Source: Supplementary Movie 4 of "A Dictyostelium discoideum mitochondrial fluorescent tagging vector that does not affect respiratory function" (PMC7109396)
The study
The authors build a plasmid, REMIT, that expresses the red fluorescent protein mRFPmars with the N-terminal mitochondrial localization sequence of the D. discoideum protein GcvH1, and test it as a tag for mitochondria in living cells.

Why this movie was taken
To follow the tag by high-resolution live imaging. Live wild-type (AX3) cells expressing REMIT were filmed on a Zeiss LSM 900 Airyscan 2 with a 63x oil objective. The single channel, shown in grey, is mRFPmars, designed to be targeted to the mitochondrial matrix; there is no marker for the cell outline or nucleus. Z-stacks of 25 planes covering 4.32 µm were recorded at 2.55 s per stack; playback is given as 5 images per second. The file has about 55 distinct images, and it is unsure whether each is a projection or one plane of a stack. No clock or scale bar is visible in the first and last frames.

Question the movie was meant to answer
How is the tagged signal distributed in a living cell, and what, if anything, changes over time?

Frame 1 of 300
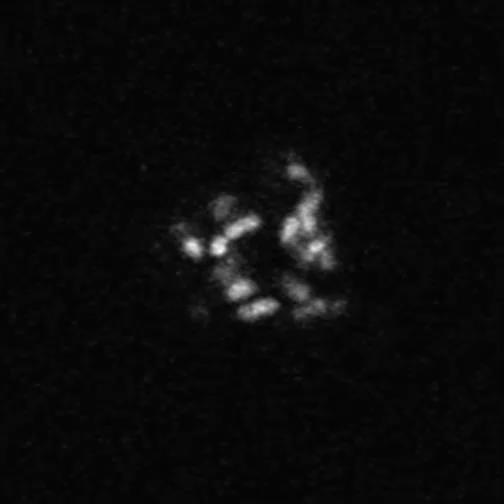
The Dictyostelium amoeba is showing its mitochondria as a scattered set of separate short bodies, which is what a matrix-targeted protein should reveal. The GcvH1 leader is borrowed from a subunit of the glycine cleavage system. In mitochondria generally, such N-terminal leaders are threaded through the outer and inner membrane translocases, driven by membrane potential and matrix Hsp70, and then usually cut off, so mRFPmars should end up trapped in the matrix. Here the spaces between the bodies are almost black, so little mRFPmars seems to remain in the cytosol, although without a second mitochondrial marker their identity rests on the design and on their shape.

About a dozen bodies are visible, from round to short rods, with a crowded, partly unresolved group along one flank. They surround a dark centre that could hold the nucleus or a vacuole; neither is marked. Fainter bodies probably lie at another depth or carry less mRFPmars. A round body touches the end of a rod, but one image cannot separate fission, fusion or simple contact.

In other work, Dictyostelium mitochondria move along microtubules, divide and fuse, while the crawling cell also carries them along. Imaging every few seconds tests whether the tag stays confined while they rearrange.

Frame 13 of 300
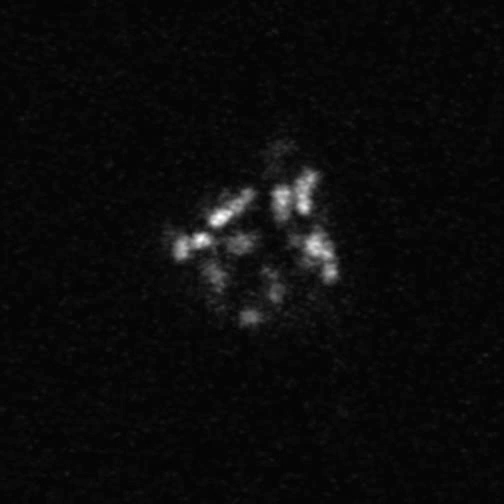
The mitochondria are being reshuffled inside the cell within only two image changes, about 5 s if each image is one stack, while the overall area they occupy stays nearly in place. Neighbours turn and shift by different amounts, so whole-cell crawling alone cannot explain it. Motor transport on microtubules and cytoplasmic flow are both plausible, and neither is labelled here.

The rod with the round body at its end first swings upright, still touching it. A longer oblique rod, brighter at one end, then lies nearby. The two may have aligned or fused, but the round body could equally have left to join the pair at the cell's edge, and the steps are too coarse to track it. The crowded flank opens into separate rods, so at least part of that group was overlapping mitochondria rather than one network.

The bodies along the lower edge dim or disappear, losing about a third of their summed signal while the rest of the cell does not dim, probably because they leave focus. mRFPmars stays confined to discrete bodies, with no obvious cytosolic rise.

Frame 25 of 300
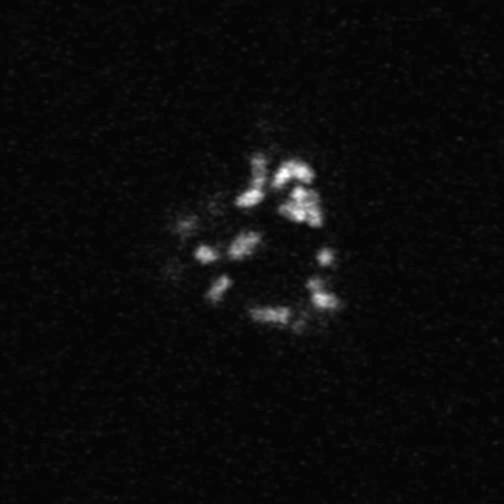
The mitochondria keep rearranging as separate bodies, and one contact now argues against completed fusion. The oblique rod bends into an L within one image step and stays bent in the next, its compact bright part and dimmer arm moving together. In other cells even transient fusion lets mitochondria exchange matrix proteins [PMC9626967], so the lasting contrast favours two mitochondria touching end to end; different depths could also explain it.

Beside it, the two parallel rods crowd together, then resolve into an arch. Below them, the flank group becomes a compact cluster, and a round body and a short rod now lie apart from it. Fission is possible, but the step is too coarse to exclude separation of mitochondria that only overlapped. Several dim bodies sharpen, probably by entering focus.

Faint bodies leave the interior, so the mitochondria now ring a larger dark region, perhaps the nucleus or a vacuole that excludes them. The cytosol stays dark.

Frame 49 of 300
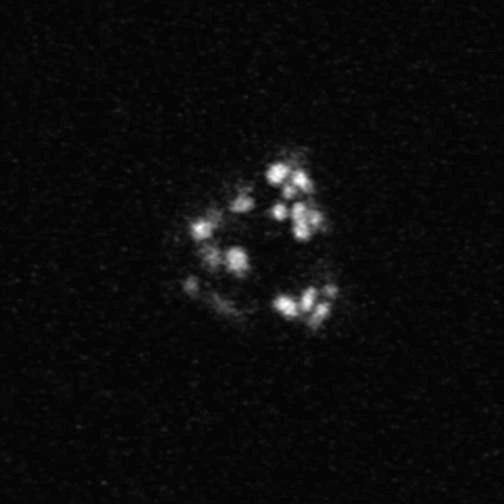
The mitochondria alternate between holding position and abrupt reshuffling, and most now appear as short, round bodies. The L-shaped pair and the neighbouring arch largely keep their shapes for two image steps, then give way to a compact group of round bodies. Rods may have divided, but tilting end-on or separation of touching mitochondria would look the same. No sustained narrowing followed by a traceable split is visible.

The L's dim arm brightens to match its foot before the pair breaks up, which weakens my earlier argument against fusion: matrix mixing is possible, though a change in depth is simpler. At the opposite edge, the rod and its neighbour briefly form a continuous band, then resolve into several bodies that stay clustered, so the band was probably close apposition rather than lasting fusion.

In the third step the mitochondria line the cell's upper side as a row of bodies and nearly close a ring around the dark interior, then open it again as that row breaks up. One small body on the ring's outer side dims to less than half, recovers, and then disappears; coming and going so fast, it is probably moving in depth rather than losing its tag. The interior itself stays free of mitochondria, and mRFPmars stays confined. Motors, cytoplasmic flow or cell-shape change could drive this local regrouping.

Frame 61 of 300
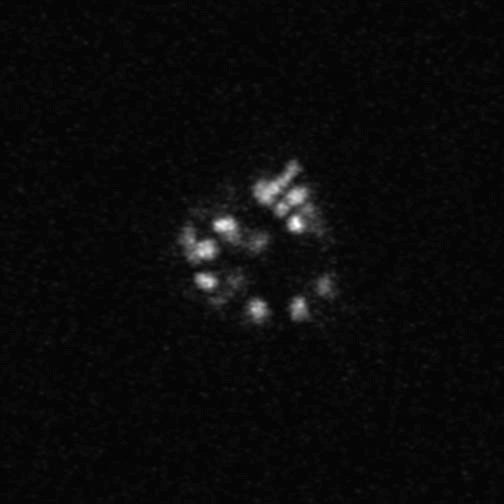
The mitochondria regain elongated shapes, so the round forms of the last interval were probably not lasting fragments. The round body bordering the dark interior becomes an oblique rod in the first image step with no partner visibly joining it, which fits a rod tipping from end-on to side-on. This weakens the case for division that I left open earlier.

In the second step, the group at the upper edge shows a thin, slightly beaded rod pointing toward the periphery from a thicker base. A rod turning into view, round mitochondria lining up, or one being drawn out by a motor or cytoplasmic flow could all produce it; fusion is not shown.

The cluster at the opposite edge loosens into well-spaced bodies, supporting close apposition there rather than a fused network. A faint body now intrudes on the dark interior, so that space is not strictly fixed. mRFPmars still stays in discrete bodies, without visible cytosolic release.

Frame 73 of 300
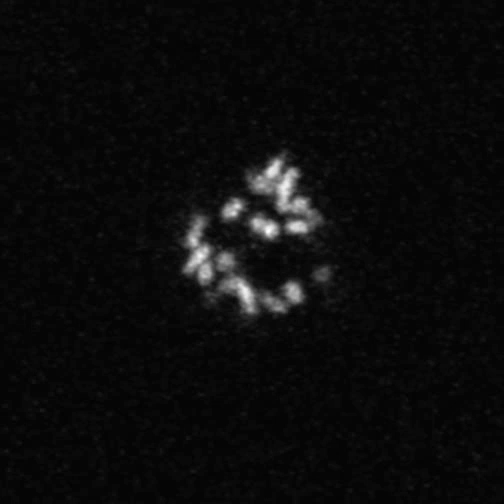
The mitochondria continue to turn and regroup individually, and many now lie lengthwise as short rods. In the group at the upper edge, the thin rod's thick base first resolves into a round body beside it, so that beaded shape was probably at least two mitochondria in contact rather than one being drawn out. Two neighbouring bodies next to it meanwhile give way to a continuous rod; alignment or tilting explains this as well as fusion.

The round body at the lower edge also becomes an oblique rod in one step, then gains a side arm where a faint body had been. This is probably a second mitochondrion rising into focus and touching it, though fusion remains possible. The opposite flank draws together, then resolves into closely packed rods.

A two-lobed body now borders the dark interior, narrowing it from above, so whatever excludes mitochondria there probably shifts or changes shape. The spaces between bodies stay dark, so mRFPmars appears to remain enclosed throughout this movement.

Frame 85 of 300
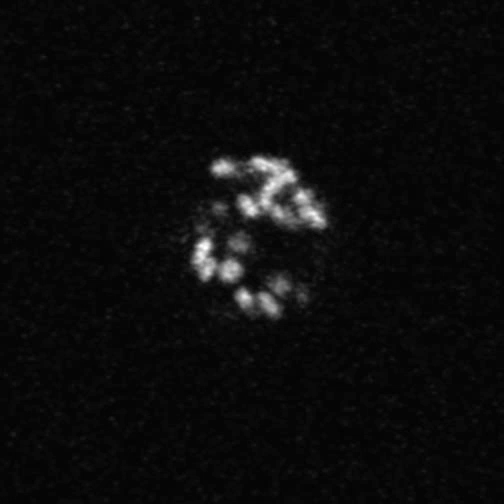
The mitochondria at the upper edge draw into a chain while contacts elsewhere come apart, so association and separation run side by side in one cell. The upper group first lines the cell's periphery as a beaded arc, then folds into a zigzag with side arms. Bodies sliding together along microtubules or being packed by cytoplasmic flow could do this; its uneven, beaded brightness gives no evidence of a shared matrix. A faint bridge reaches an outlying rod, either a thin extension or a dimmer mitochondrion at another depth.

The two-lobed body above the dark interior becomes two round bodies with a gap between them. This is the best fission candidate so far, because a waist preceded the split, but two touching mitochondria would look alike, and the pair cannot be followed afterwards.

The lower rod and its side arm are replaced by separate bodies, favouring contact over fusion there. The flank cluster packs tightly, then loosens, and a faint body enters the edge of the dark interior. mRFPmars remains confined.

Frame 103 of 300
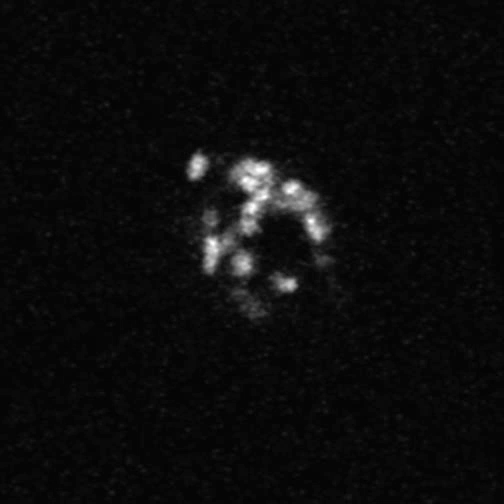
The mitochondria are redistributing around the dark interior, and one can be followed on its own. The outlying rod at the upper edge loses its faint bridge to the chain, then moves outward over three image steps while tilting. Its consistent direction suggests motor transport or carriage in an advancing part of the cell, neither of which is labelled. The bridge may have been a drawn-out thread that broke, making fission possible, but a dim mitochondrion leaving focus fits equally well.

The zigzag chain gives way to nested arcs, then to a beaded arch whose arms run down both sides of the dark space. Separate round bodies resolve along one arm, supporting contact rather than a shared matrix. This curved lining suggests mitochondria packing against a large compartment, perhaps the nucleus or a vacuole.

At the lower edge, the paired bodies give way to a faint streak, while a dim body nearby sharpens, probably through changes in depth. mRFPmars remains confined.

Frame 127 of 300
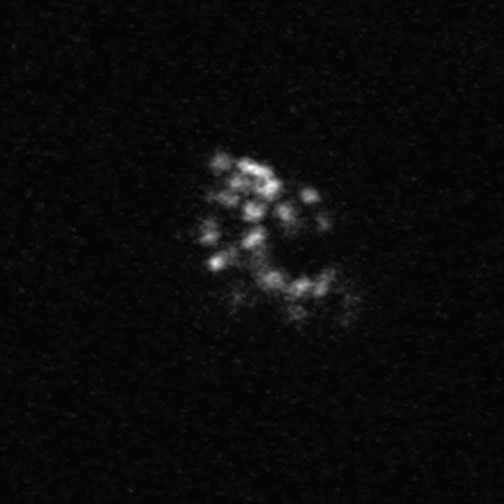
The mitochondria close into a ring around the dark interior and then partly scatter, which strengthens the idea that they pack against a real compartment. As the arch's arms spread, bodies line almost its whole edge. The ring then opens on the outer side, leaving a beaded arc below. The dark space persists but its edge shifts as bodies press in from above, so it is probably a nucleus or vacuole moving or deforming with the cytoplasm.

The upper outlying rod becomes dimmer and rounder, then lies closer to the upper group. If it is the same body, its outward run has reversed, so I read too much into that consistent direction earlier. Bidirectional motor transport or retraction of that part of the cell could explain it.

On the flank, a smooth rod with a round body at its tip gives way within one step to separate bodies. Fission is possible, but no narrowing is caught and tilting or loss of contact remains likely. The arch's continuous arm also resolves into separate bodies, favouring contact over fusion. mRFPmars remains confined.

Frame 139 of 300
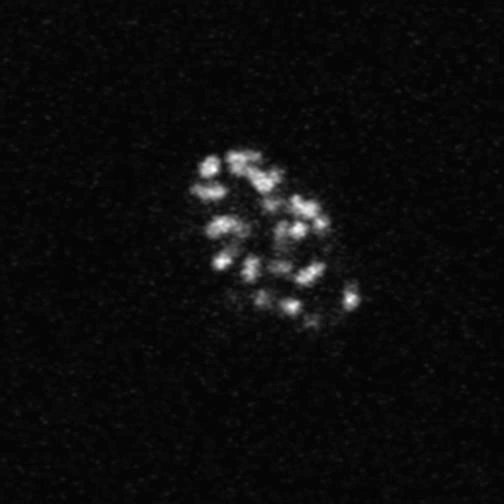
The mitochondria break out of their curved lining and spread through the cell as separate short bodies, while the dark interior largely fills in. In the first image step the lower arc sharpens into a beaded C, and a rod and a round body brighten on the outer side, nearly restoring the ring. In the next, the C gives way to spaced rods and round bodies, again favouring contact over a fused network.

Bodies now occupy much of the former dark space, and another gap opens among the upper mitochondria as their crowd loosens. My earlier confidence in one persistent compartment was therefore too strong: a nucleus may have shifted in depth, a vacuole may have moved or shrunk, or the space may simply have been cytoplasm.

At the lower periphery, an outlying body brightens almost in place, best explained by rising into focus rather than new import of mRFPmars, which should take longer than a few seconds. The spaces between bodies stay dark, so the tag remains confined.

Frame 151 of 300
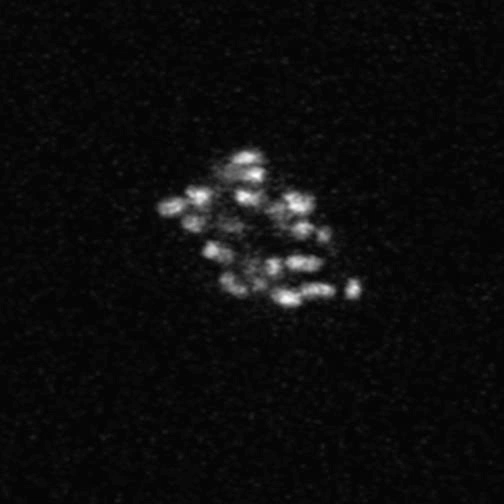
The mitochondria are lining up side by side: many bodies in the upper and lower groups now lie as short, roughly parallel rods. An orientation shared across the cell suggests a common influence, such as a change in cell shape, cytoplasmic flow or aligned microtubules. The cell may be spreading along that axis, since mitochondria on one flank move outward while the lower edge of the group draws inward, but its outline is unmarked.

On that outward-moving flank, a round body and rods first meet in a branched group, then resolve into three separate bodies, again favouring contact over a shared matrix. The lower oblique rod turns lengthwise with a small round body at its end, and a gap then opens between them.

The outlying lower body lengthens into an oblique rod, then a short upright body and a neighbouring rod occupy that region. Together they look longer than the earlier rod, so tilting plus another mitochondrion's arrival fits better than simple fission. mRFPmars remains confined.

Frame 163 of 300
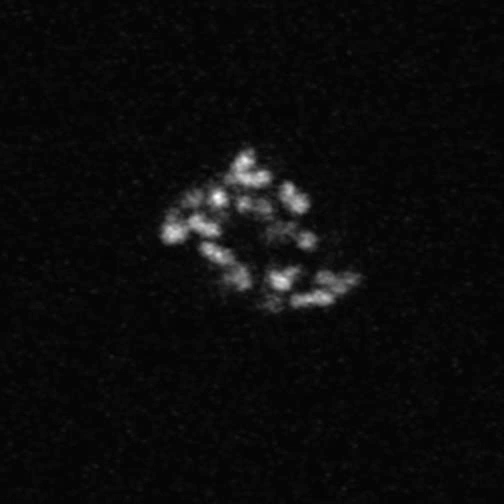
The mitochondria lose their shared alignment within one image step and, in the next, again surround a dark interior. The side-by-side order I read as a common influence was therefore brief. The occupied area hardly widens, which gives no support for continued spreading of the cell.

In the lower group, the two rods lying end to end swing apart into separate oblique rods, favouring contact over lasting fusion. Just above them, a round body and a rod appear to line up into a long beaded chain, which one step later gives way to a compact body with a short arm. Bodies docking and tilting explain such a rapid reversal most simply. Brief fusion is not excluded, since transient events make up nearly half of mitochondrial fusions in other cells [PMC9626967], and individual identities are lost between steps.

Faint bodies clear from the centre as rods line its lower flank. This partly revives the idea of a compartment there: a nucleus shifting in depth could explain it, as could mitochondria simply leaving focus. A contractile vacuole refilling fits less well, because the space clears in one step, whereas labelled vacuoles in other wild-type Dictyostelium in water last about 34 s on average [PMC7262877]. mRFPmars remains confined.

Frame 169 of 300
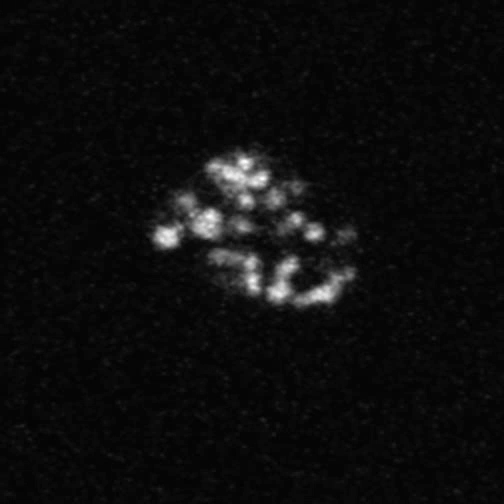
The mitochondria regroup again within a single image step, and different parts of the cell do different things. Along the lower edge, the compact body with a short arm stretches into an upright rod with a round foot, while its neighbours line up into a curved chain. Together they cup a small dark pocket, possibly a vesicle or vacuole they bend around, though it could be plain cytoplasm.

On the opposite flank, a rod and the bright round body above it are replaced by one broad, mottled round body. Two or more overlapping mitochondria explain this better than fusion or swelling, because its texture is uneven and it appears within seconds. The V-shaped upper pair likewise becomes a tight cluster, while the two-lobed body beside it disappears, probably by moving or changing depth.

A faint body now sits in the former dark centre, which weakens the compartment I revived last time. mRFPmars remains confined.

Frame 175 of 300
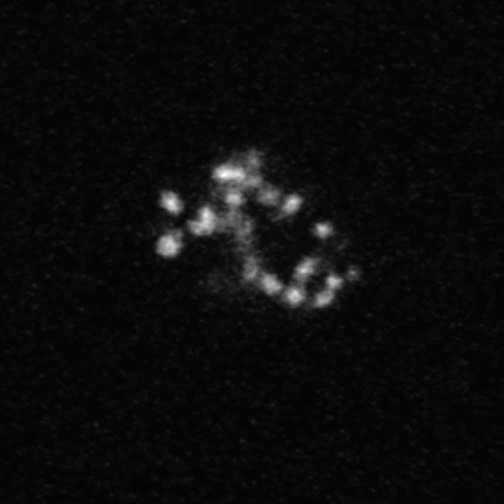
The mitochondria move out of the cell's middle within one image step and line a larger dark space, from the upper group around to the lower edge. A nucleus moving in depth or simple cytoplasmic flow could clear it. A contractile vacuole filling there is less likely, since labelled vacuoles in other wild-type Dictyostelium in water last about 34 s on average [PMC7262877], and this space opens in a few seconds and has filled in before as quickly.

Along the lower edge, the curved chain resolves into separate round bodies and short rods, again favouring contact over a shared matrix. They still cup the small dark pocket, now narrower, which modestly supports a vesicle or vacuole there. The broad mottled body on the opposite flank becomes a smaller two-part body, supporting overlap rather than swelling, while its dim neighbour sharpens, probably by entering focus.

A faint, smeared band now joins the upper and lower groups. Mitochondria moving during acquisition or lying out of focus explain it better than a fused tubule or leaked mRFPmars, because the remaining cytosol stays dark.

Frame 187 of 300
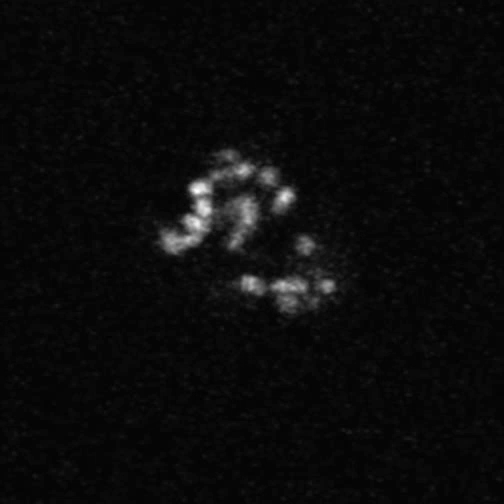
The mitochondria separate into an upper and a lower group, then each group lines up in its own way. The faint band that joined them breaks in the first image step, leaving a compact, uneven patch near the upper group. This supports blurred or out-of-focus mitochondria over a fused tubule.

In the next step, the separate round bodies on the flank give way to a beaded chain that continues into an arch over the patch, now a dim curved body. Sliding along shared microtubules or packing by cytoplasmic flow could align them. The still-visible beads argue for contact, although fusion at individual junctions cannot be excluded.

The lower bodies first crowd together, closing the small dark pocket, then flatten into a row. The vesicle or vacuole I favoured there is therefore less certain; it may have moved or emptied, or the pocket was only cytoplasm. An isolated body nearby shifts inward, perhaps as that side of the cell retracts. mRFPmars remains confined.

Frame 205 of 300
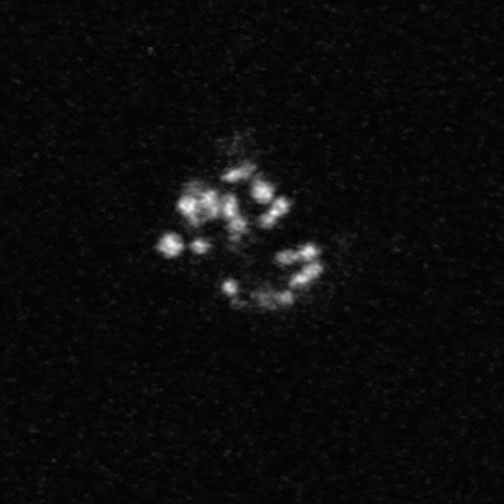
The mitochondria break up the beaded chain on the flank and reassemble into new groups, while one at the chain's former end hardly moves. In the first image step a round body separates there and the rest folds into a zigzag; in the next, the zigzag's lower half has resolved into separate bodies while its upper half stays joined. This modestly supports contact over a shared matrix, although fission at that end remains possible because no narrowing is caught. The end body shifts by no more than about a quarter of its width over the three steps, while its neighbours regroup completely. That argues against uniform cytoplasmic flow and fits tethering at the flank or selective motor transport of the others, neither of which is labelled.

Above the fading central patch, a wavy rod reaches an outer body with only a dim junction between them; one step later a gap separates them, so lasting fusion is unlikely. Below, the row blurs and disperses, a compact body sharpens, probably on entering focus, and the group then curves around a reopened dark space. A returning vacuole could shape that arc, but cytoplasm would look the same. mRFPmars remains confined.

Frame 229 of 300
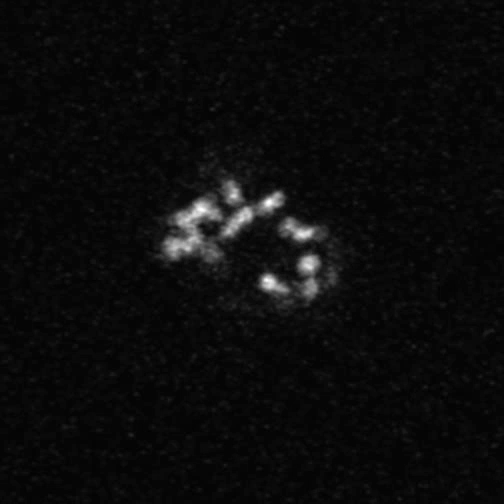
The mitochondria at the cell's upper and lower edges fade together, and within two to three image steps others line the lower flank again around a dark space. Movement in depth explains this better than loss and new import of mRFPmars, which would take longer. Because that arc vanishes and returns so quickly, it need not mean that a vacuole refilled.

One rod beside the upper group can probably be followed. It tilts back and forth for three image steps, about 7.5 s, while keeping its length, so it seems to stay intact as its neighbours regroup. In the fourth step it lies nearer the group and looks about a quarter shorter, from tipping in depth or because it is another mitochondrion. It briefly meets a broad, uneven curved body, which then gives way to a slim rod lying nearly end to end with it, favouring overlap over fusion.

The mottled upper body likewise resolves into separate rods. The round body on the flank again stays nearly still before joining a branched cluster, supporting tethering. mRFPmars remains confined.

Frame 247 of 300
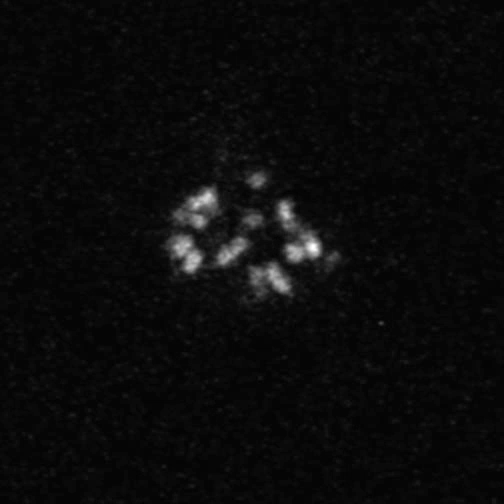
The mitochondria first hold an open ring around the dark interior, then move into it within one image step. A rod and a fainter body now cross that space, so it can hardly be a rigid, fixed compartment, unless the nucleus or a vacuole has moved in depth beneath them.

The rod I followed earlier and its end-to-end neighbour do not stay paired. A round body appears near the first, while only a faint body remains toward the upper edge; an oblique rod then lies close to the round body's place. A rod tipping end-on and back fits this better than rapid fragmentation and fusion, though identity is uncertain.

On the flank that holds the long-stationary round body, the joined group opens a gap and resolves into upper and lower clusters, again favouring contact over a shared matrix. A body still sits at the stationary one's place in the lower cluster, shifting by only about a third of its width. This fits tethering there, though crowding makes its identity less certain. On the opposite flank a different round body dims, then brightens as it moves by about one body width, and a branched group then occupies its area. Mitochondria on the two flanks are therefore held to different degrees at the same time. mRFPmars remains confined.

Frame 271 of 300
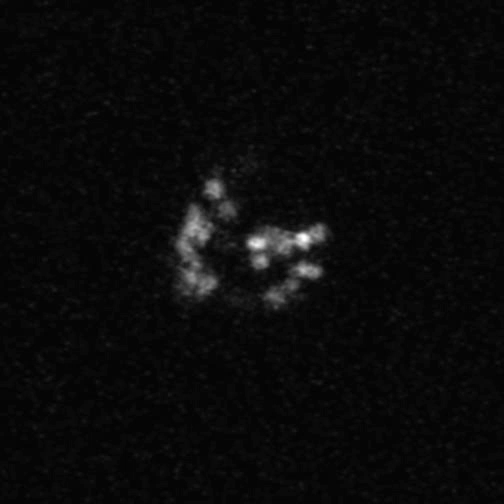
The mitochondria withdraw from the cell's middle again and gather on two opposite flanks, with a widening dark space between them. The oblique rod that crossed it is gone within one image step. A round body appears beside one flank group, so the rod may have tipped end-on while moving there; but a rod with the same tilt now lies against the other flank group, at a similar distance, so its destination is uncertain. A shifting nucleus or vacuole, or diverging cytoplasmic flow, could clear that space.

Two round bodies at the upper edge can probably be followed across all four steps, about 10 s. They drift together toward one flank and draw slightly closer, yet stay distinct, so proximity alone does not lead to fusion here. Shared flow or a common microtubule could carry them.

That flank packs into an almost continuous column. Opposite, bodies close into a small loop, then form an uneven row one step later, favouring changing contacts over a stable ring-shaped mitochondrion. The lower bodies fade and then sharpen, probably through depth changes. mRFPmars remains confined.

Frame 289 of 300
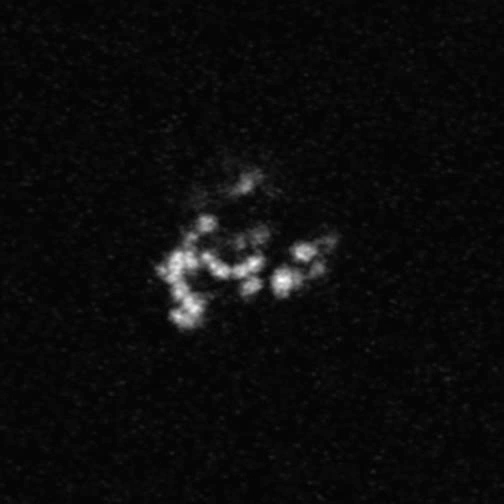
The mitochondria reverse their withdrawal from the cell's middle and bridge the two flanks. A bright round body at the inner end of the opposite group can probably be followed across all three image steps, about 7.5 s. It moves steadily toward the packed column, appears as a rod on the way, and ends up almost touching it. A second rod then meets it from behind, forming a beaded arc. Since the column does not move to meet it, motor transport along a microtubule fits better than whole-cell drift, though local flow remains possible. The visible beads argue for contact rather than a shared matrix.

The column meanwhile resolves into rods lying side by side, so its continuity was close packing, then bends and thickens at its lower end. The opposite group passes through a V and breaks into separate bodies.

At the upper edge, one body becomes a touching pair, then one oblique streak. A second mitochondrion changing depth explains this better than fission and refusion. mRFPmars remains confined.

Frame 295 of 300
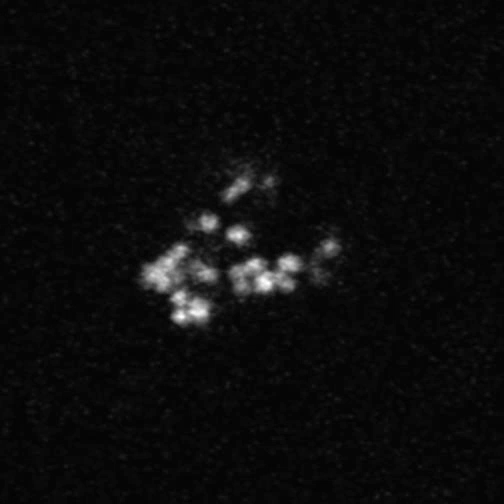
The mitochondria break the bridge between the flanks within one image step, so the beaded arc was a brief contact rather than a fused tubule. The inner body stays near the packed column and dims, while the rod behind it joins a compact cluster. Two bright bodies of the opposite group appear to move inward to complete that cluster, and the column's upper part shifts outward in the same direction. A round body above the column, the column's lower end and an outlying body on the far flank hardly move, so local cytoplasmic flow or selective motor transport fits better than whole-cell drift.

The column divides into an oblique upper group and three round bodies below, again showing that close packing had hidden separate mitochondria. A bright round body replaces two faint ones near the dark interior, and the streak at the upper edge sharpens into a slim rod; both probably entered focus.

mRFPmars remains in discrete bodies as their arrangement changes, with no fission or fusion firmly established in this movie.

